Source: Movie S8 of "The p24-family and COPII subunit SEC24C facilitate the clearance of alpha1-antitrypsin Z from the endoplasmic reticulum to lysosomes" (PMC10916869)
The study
The authors ask how ATZ, the misfolding Z mutant of the secretory protein alpha-1-antitrypsin, is handled after it is made in the endoplasmic reticulum (ER), and whether p24-family proteins such as TMED9 have a part in this. They express fluorescently tagged proteins in cultured cells and film them live.

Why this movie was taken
It is a drug-treatment test in a live normal rat kidney (NRK) cell. The cell expresses ATZ-Venus (green), Cerulean-TMED9 (gray) and the lysosome marker LAMP1-mCherry (red). It is treated with 250 nM bafilomycin A1, which inhibits the vacuolar-type ATPase, together with 10 mM 3-methyladenine, a class III PI3 kinase inhibitor that acts on steps before LC3-II forms. Spinning disk confocal, 60x objective, one merged colour panel. The printed clock runs from 0 to 720 min over 49 frames, so about 15 min per frame if evenly spaced. No scale bar is visible in the first and last frames.

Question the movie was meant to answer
With both inhibitors present, how are ATZ and TMED9 distributed over 12 h, relative to each other and to LAMP1-marked lysosomes?

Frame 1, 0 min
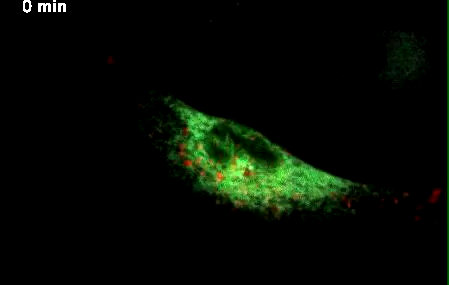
ATZ is made and folded in the ER, but the Z mutation makes it misfold and tend to polymerise, so much of it is retained instead of being secreted. Work in other systems shows that retained ATZ can be cleared by proteasomal ER-associated degradation or delivered to lysosomes, partly by autophagy. TMED9, a p24-family membrane protein, normally cycles between ER, ER-Golgi intermediate compartment and Golgi as a cargo receptor and coat adaptor, so it could meet ATZ early in the pathway.

The two drugs act at different steps. Bafilomycin stops lysosomes acidifying, so ATZ that reaches them should persist and Venus should be less acid-quenched. 3-methyladenine limits the PI3P needed to start autophagosomes, though it also affects endosomes. If ATZ still gathers inside LAMP1 compartments, a route resistant to 3-methyladenine is likely; if not, it probably stays in the early secretory pathway.

At time zero, ATZ fills a fine cytoplasmic meshwork, as expected for ER, sparing the nuclear region and densest beside it, where ER and perhaps Golgi membranes crowd together. Paler patches there suggest TMED9 overlap, but the merge cannot settle this. LAMP1 marks separate puncta beside the nucleus and toward the cell edges; most contain little ATZ, and the few mixed ones could be lysosomes lying over ER.

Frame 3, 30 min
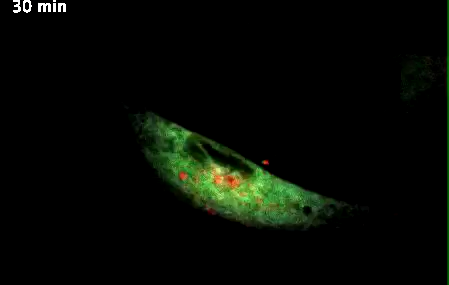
ATZ still fills the ER-like meshwork 30 min in, with no sign of it gathering in lysosomes: the more isolated LAMP1 bodies remain largely free of Venus. Since bafilomycin should protect Venus from acid quenching, this suggests little ATZ has arrived there yet, though half an hour is early. The cytoplasm toward both ends of the cell looks paler, so TMED9 may contribute relatively more there, still spread along with ATZ rather than sorted away from it.

Lysosomes have shifted more. LAMP1 puncta at the tapered end faded by 15 min and are now gone, while a cluster beside the nucleus has become more prominent. Dynein-driven inward transport could explain this, but the cell has also changed shape and probably its focal plane. The mixed signal around that cluster may simply be lysosomes among crowded ER and Golgi.

A round space excluding all three markers has appeared near the tapered end. It could be a swollen endosome, as PI3-kinase inhibition can produce in other cells, but it lacks a clear LAMP1 rim.

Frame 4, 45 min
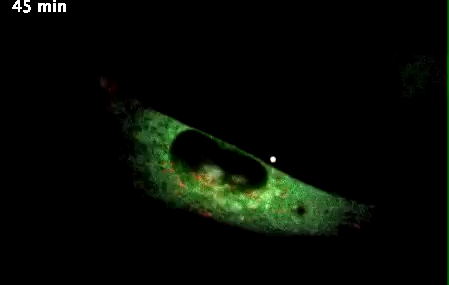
ATZ remains spread through the ER at 45 min, with no clear build-up inside lysosomes. The nucleus now appears as a broad compartment free of all three markers, with only a thin ATZ-containing strip, probably nuclear envelope and adjacent ER, between it and the cell edge. An abrupt change in nuclear outline like this most likely reflects a different optical level rather than nuclear swelling.

TMED9 contributes strongly to two pale, soft-edged patches indenting or overlying the cytoplasmic side of the nucleus. Their position suits Golgi or ER-Golgi intermediate membranes, and some ATZ may share them, but they look out of focus.

The large LAMP1 bodies have given way to small puncta beside the nucleus, and faint LAMP1 signal is visible at both cell tips. This weakens the earlier suggestion of inward transport; lysosomes moving through the focal plane fit better. The round space near the tapered end persists, still without a LAMP1 rim, so it is a real, lasting structure, possibly a vacuole.

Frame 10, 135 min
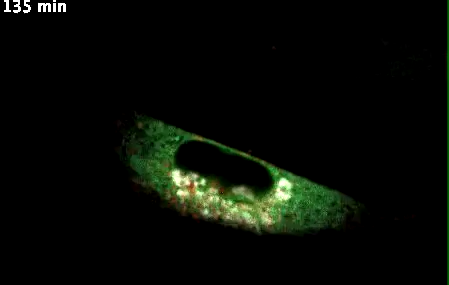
TMED9 concentrates into rounded bodies packed beside the nucleus, but ATZ does not yet follow it. Pale patches begin to stand out at 60-75 min, become distinct by 90-105 min, and then form a dense crescent along the cytoplasmic side of the nucleus and around one end. Between 45 and 135 min TMED9 signal in the outer cytoplasm falls by about a third, while ATZ there hardly changes, so TMED9 is leaving the ER for this cluster as ATZ stays. Within the cluster, ATZ is about as strong between the TMED9 bodies as over them, which is what ER threading through the cluster would give. The nuclear outline changes little during this steady build-up, so a focal shift alone is unlikely.

Many LAMP1 puncta lie between these bodies, though strong TMED9 signal could mask LAMP1 within them. They could be swollen Golgi or ER-Golgi intermediate membranes, since bafilomycin may also disturb Golgi pH, or endolysosomes. The lack of extra ATZ in them gives no sign of ATZ arriving at a degradative compartment.

The vacuole-like space shrinks beside the growing cluster at 105-120 min and is no longer distinct at 135 min, so it was less lasting than I suggested.

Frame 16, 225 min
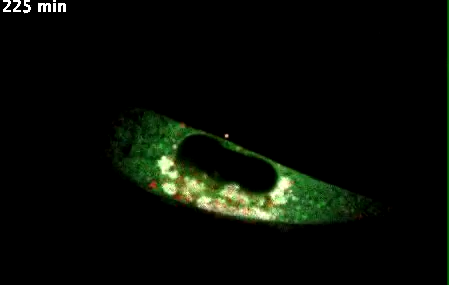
TMED9 membranes now consolidate instead of continuing to spread. The fine-grained crescent at 135 min resolves by 165-180 min into fewer, larger, brighter clumps along the cytoplasmic side of the nucleus and at both its ends, and this pattern holds to 225 min. TMED9 signal in the clumps reaches its maximum at about 180-195 min while the outer cytoplasm keeps losing TMED9. Clustering or fusion of smaller membranes probably drives this, although the cell also narrows slightly, which would crowd them.

ATZ is not enriched with TMED9 at this stage. It is no stronger over TMED9-rich membranes than over TMED9-poor gaps between them, and the perinuclear region exceeds the outer ER less than at 45 min. The slight Venus tint of the clumps is therefore explained by ER lying among them. The brightest clumps are near saturation, so some ATZ inside them could be missed.

LAMP1 bodies become easier to separate from the clumps, lying between them and along their outer flank, with no clear LAMP1 rims around them. This favours swollen Golgi or ER-Golgi intermediate membranes over endolysosomes, though masked LAMP1 remains possible. TMED9 has thus gathered at a juxtanuclear site while most ATZ remains in the ER.

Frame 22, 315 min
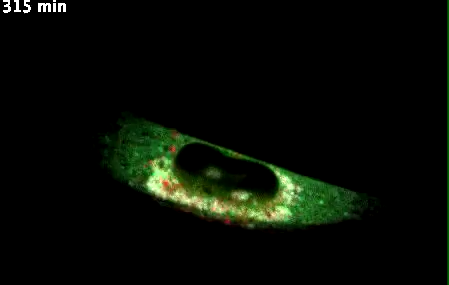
The TMED9 membranes stay beside the nucleus but pack into a more continuous belt. The separate large clumps of 225-240 min lose their outlines from about 255-270 min, and by 315 min finer, closely spaced elements run along the cytoplasmic side of the nucleus and around both ends. The consolidation I described was therefore not a lasting trend toward fewer, larger bodies; clustering, with membranes remodelling within the cluster, fits better than progressive fusion.

The belt takes on a stronger Venus tint, especially at its ends, mainly because TMED9 signal there declines by roughly 15% while ATZ rises modestly throughout the cell. ATZ around the nucleus stays about 1.3-1.4 times as strong as in the outer ER and still does not follow the TMED9 bodies, so the tint is not yet evidence that ATZ is accumulating in them. TMED9 could be leaving, being degraded or moving out of focus, or Cerulean could be bleaching. LAMP1 puncta remain interspersed or along the flank, mostly distinguishable and without ATZ-filled lumens, so delivery to lysosomes is still not evident.

A small unlabelled space persists within the cluster at the blunt end from 270 min, possibly a swollen vacuole, without a clear LAMP1 rim. The soft TMED9 patch over the nucleus, growing from 285 min, is probably membrane above or below it, or in a nuclear fold.

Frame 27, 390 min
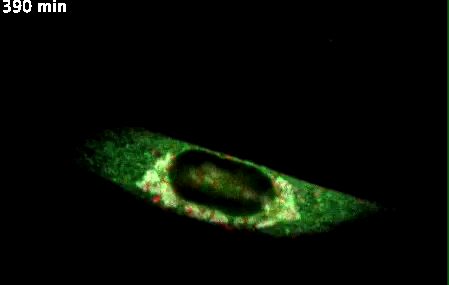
ATZ begins to gather with the TMED9 membranes. Until about 330 min ATZ was no stronger over TMED9-rich membranes than between them; by 360-390 min it is about 10-20% stronger there, and the perinuclear ATZ excess over the outer ER edges up to about 1.5-fold. TMED9 signal is falling meanwhile, so this is not just more TMED9 membrane in view. ATZ is probably entering or being held in these membranes at last, though ER crowding around them could contribute. The outer ER still contains plenty of ATZ.

The membranes are now arranged as two masses at the ends of the nucleus, joined by a narrow strip along the cytoplasmic side. The nucleus or focal level probably shifted: a label-free nuclear margin emerges on that side at 360 min and is nearly continuous by 390 min, when the nucleus lies nearer the middle of the cell's width. The thinner strip therefore need not mean that membrane was lost. The patches over the nucleus spread into a diffuse band, now cut off from the belt by this margin, which supports membranes lying above or below the nucleus, or in a fold.

LAMP1 puncta dot the strip and its outer flank, distinct at 390 min and without obvious ATZ-filled lumens, so lysosomal delivery remains unproven. The small vacuole-like space at the blunt end is no longer distinct by 345 min, so it was transient or left the focal plane.

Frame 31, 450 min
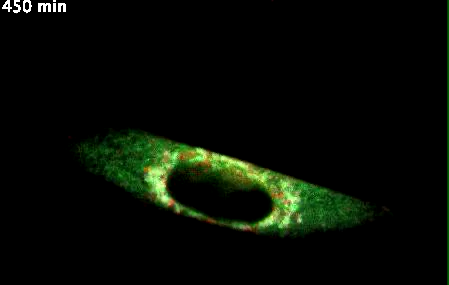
The nucleus and its surrounding membranes trade places across the cell's width, so ATZ and TMED9 now encircle the nucleus. The nuclear centre moves from about 0.4 to 0.6 of the way across the cell between 390 and 450 min, toward the edge that held the belt. The belt thins throughout this move, while ATZ- and TMED9-bearing membranes fill in along the opposite edge, previously only a thin strip; the two flanks carry similar amounts of TMED9 by 405 min, and the new one dominates from 420 min. Over the same frames the diffuse band over the nucleus slides toward that edge and merges with the new membranes by 435-450 min. This coordinated shift supports membranes lying above or below the nucleus and argues against my alternative of a nuclear fold. Nuclear rolling or sideways displacement, probably motor-driven, could explain it; a tilting cell could contribute.

ATZ and LAMP1 signals mix along the new flank, but their fine patterns match little better than chance, so layered or crowded membranes are enough to explain it. LAMP1 bodies remain distinguishable among the membranes, notably at the blunt-end shoulder of the nucleus, with no clear ATZ-filled lumens. ATZ still fills the outer ER, while around the nucleus it rises to about 1.7 times the outer level, so ATZ continues to concentrate alongside TMED9 despite the rearrangement.

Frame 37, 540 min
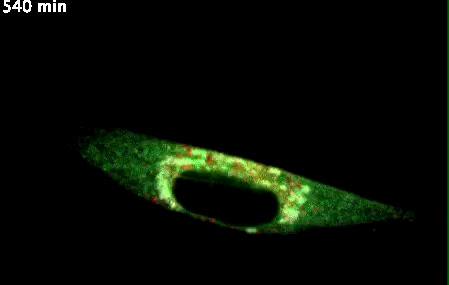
The ATZ- and TMED9-bearing membranes finish changing sides: the ring at 450 min was a transitional stage. They now form a thick arch along the newly occupied flank and around both nuclear ends, while the former belt side thins to a line with a few LAMP1 puncta and one small ATZ/TMED9 body. The nucleus now lies against that edge, so its displacement or rolling probably carried or displaced these membranes.

Within the arch, rounded bodies at the blunt end, clearest at 465-480 min, give way to a smoother, curved band by 540 min, so remodelling within the cluster continues. The Venus tint also strengthens over TMED9, suggesting that ATZ still builds up there, although the outer ER keeps a dimmer, widespread ATZ pool.

LAMP1 puncta sit between the bands, mostly distinct. Mid-flank, ATZ and LAMP1 still mix even though the membranes are now sharper, so some shared compartments are possible, but close packing explains it equally well and no LAMP1 rims enclose ATZ.

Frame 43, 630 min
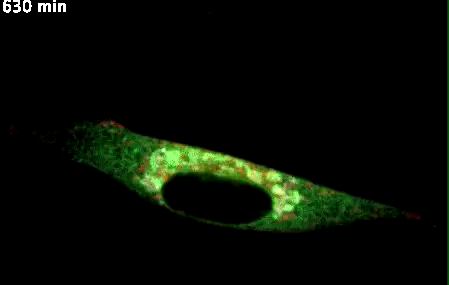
ATZ stays with TMED9 in the arch around the nucleus, whose position has largely settled, so slow remodelling within the cluster now dominates. The smooth band at the blunt end breaks into rounded bodies by 585-600 min, then forms a larger, Venus-rich mass by 630 min. The smoothing at 540 min was therefore temporary, and membranes probably keep clustering and separating. The small ATZ/TMED9 body on the thin side travels along the nuclear edge and appears to join the tapered-end cluster by 585 min, fitting gathering beside the nucleus.

The outer ER still carries dim ATZ, with its meshwork clearer at the blunt end.

LAMP1 puncta become visible at the cell's extremities, including both tips by 630 min, without obvious ATZ. Outward transport or a focal change could explain this. Some pinkish bodies at the nuclear ends mix TMED9 with LAMP1, but without ATZ-filled LAMP1 rims, lysosomal delivery remains unproven.

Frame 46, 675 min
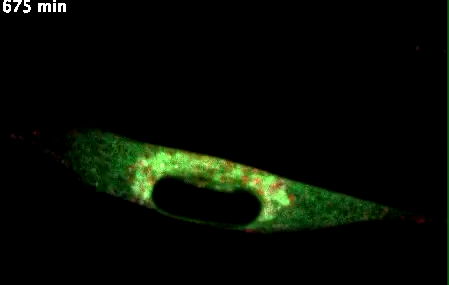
ATZ and TMED9 remain together in the arch around the nucleus, but the membranes again lose their separate outlines. The rounded bodies at the tapered nuclear end, still distinct at 630-645 min, give way by 660-675 min to a patchier cluster with a compact Venus-rich mass on its outer side. This repeats the earlier cycles, so it probably reflects continued clustering and remodelling rather than lasting fusion. The outer ER keeps its dimmer ATZ.

The nucleus becomes more rod-like, and its arch-facing side turns slightly concave by 675 min. Crowded membranes may be pressing into it, though a change in optical level could look similar.

LAMP1 puncta stay interspersed among the ATZ-rich membranes without clear rims around ATZ. The bodies mixing TMED9 and LAMP1 at the nuclear ends become small and sparse, weakening the case for lasting shared compartments. LAMP1 disappears from the blunt tip at 645 min and returns at 660 min, but stays visible at the tapered tip throughout. Some lysosomes are therefore present at the cell's extremities for more than one frame, although outward transport and a change in focal level remain hard to tell apart.

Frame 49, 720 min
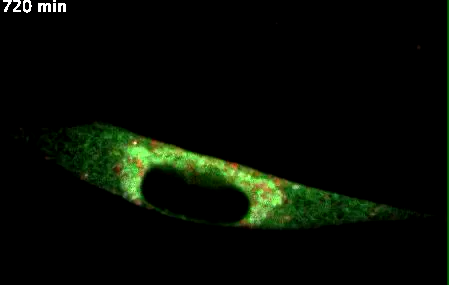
After 12 h with both inhibitors, ATZ remains with TMED9 in the membranes packed around the nucleus, at rather more than twice its level in the outer ER, which keeps its dimmer ATZ meshwork. The arch changes only in texture: the compact Venus-rich mass at the tapered nuclear end persists to 705 min, then looks patchier, in line with continued local remodelling.

The nuclear concavity softens into a dim, graded ATZ zone at 705-720 min. This looks more like membrane over a sloping nuclear surface, so I would weaken my suggestion that crowded membranes press into the nucleus.

LAMP1 puncta stand out along the arch's outer flank and at both nuclear ends, still without clear rims around ATZ and with no more ATZ in the outlying puncta than in the ER around them. A few small bodies mixing TMED9 and LAMP1 reappear near the cell edge, and a bright spot with mixed signal appears at the blunt-end shoulder by 720 min; these could be shared compartments or overlap.

The companion cell given bafilomycin alone (Movie S5) looks different: bright bodies carrying ATZ, TMED9 and LAMP1 are already spread to its edges at about 270-315 min, and they fill both daughter cells at 720 min. That comparison favours a block at a 3-methyladenine-sensitive step before ATZ reaches lysosomes, though it rests on one cell per condition and cannot exclude limited delivery.

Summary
ATZ misfolds in the ER and must be retained, degraded or moved onward; TMED9 normally cycles through the early secretory pathway. At 0-45 min, ATZ fills an ER-like meshwork, with TMED9 spread through it and LAMP1 lysosomes mostly separate. From 60-75 min, TMED9 gathers beside the nucleus, forming a dense crescent of rounded bodies by 135 min while the outer cytoplasm loses TMED9 and keeps its ATZ. These membranes clump by 165-225 min, form a finer belt by 315 min, and keep remodelling. ATZ does not follow the TMED9 bodies at first. From about 345-390 min it becomes stronger over them than between them, and the perinuclear ATZ excess over the outer ER grows from about 1.35-fold at 180-315 min to more than 2-fold by 720 min. Between 360 and 540 min, mostly at 390-450 min, the nucleus and these membranes exchange sides across the cell, leaving an ATZ-TMED9 arch that lasts to the end. LAMP1 puncta lie among and beside it. The arch is probably swollen or clustered Golgi or ER-Golgi intermediate membrane, but no marker here identifies it.

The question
Largely answered for this cell. With both inhibitors present, TMED9 leaves the outer ER for membranes around the nucleus within about 2 h, and ATZ joins it there hours later (345-720 min), while much ATZ stays in the outer ER. LAMP1 puncta remain distinguishable between these membranes and along their flank, without clear rims around ATZ (best at 390 and 720 min). Outlying LAMP1 puncta carry no more ATZ than the ER around them, and within the arch ATZ and LAMP1 overlap little better than chance. The companion cell given bafilomycin alone (Movie S5) shows the opposite outcome: bright bodies carrying ATZ, TMED9 and LAMP1 are spread to its edges by about 270-315 min and fill the cell by 600-720 min. Bafilomycin also leaves ATZ inside LAMP1 endolysosomes in mouse fibroblasts (PMC12578312). This favours a 3-methyladenine-sensitive step between the TMED9-rich membranes and lysosomes. A few small mixed bodies at 720 min leave limited delivery possible, the brightest TMED9 clumps are near saturation at 180-225 min, and one cell per condition is a weak basis for attribution.

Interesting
1. TMED9 gathers about 4 h before ATZ matches it: at 135-315 min ATZ is equal over and between TMED9 bodies, and from 345-390 min it is about 10-20% stronger over them. ATZ may enter TMED9 membranes late and be unable to leave; TMED9 oligomers trap another misfolded cargo in the early secretory pathway (PMC11414720). Cerulean bleaching could explain the falling TMED9 but not the ATZ gain; ER crowding could add to it, especially after the nucleus moves. Confidence is high for the order, low for its cause. Pulse-labelled ATZ and separate unsaturated channels would test it.

2. A juxtanuclear TMED9 cluster is not peculiar to the double block. The bafilomycin-only cell has one from 0 min, yet bodies with ATZ, TMED9 and LAMP1 then appear at its periphery. 3-methyladenine may therefore stop exit from such a site more than it creates the site. Confidence is low to moderate. Golgi and ER-Golgi intermediate markers, more cells, 3-methyladenine alone and washout would test it.

3. The membrane cluster repeatedly changes between rounded bodies and smoother bands (225, 315, 540, 585-600 min), and it changes sides with the nucleus, whose centre moves from about 0.3 to 0.6 of the cell's width. Nuclear rolling or displacement, perhaps driven by dynein or kinesin, could carry or displace the membranes; cell tilting could contribute. Confidence is high for the rearrangement, low for the cause. Three-dimensional imaging with nuclear and centrosome markers, plus nocodazole, would test it.

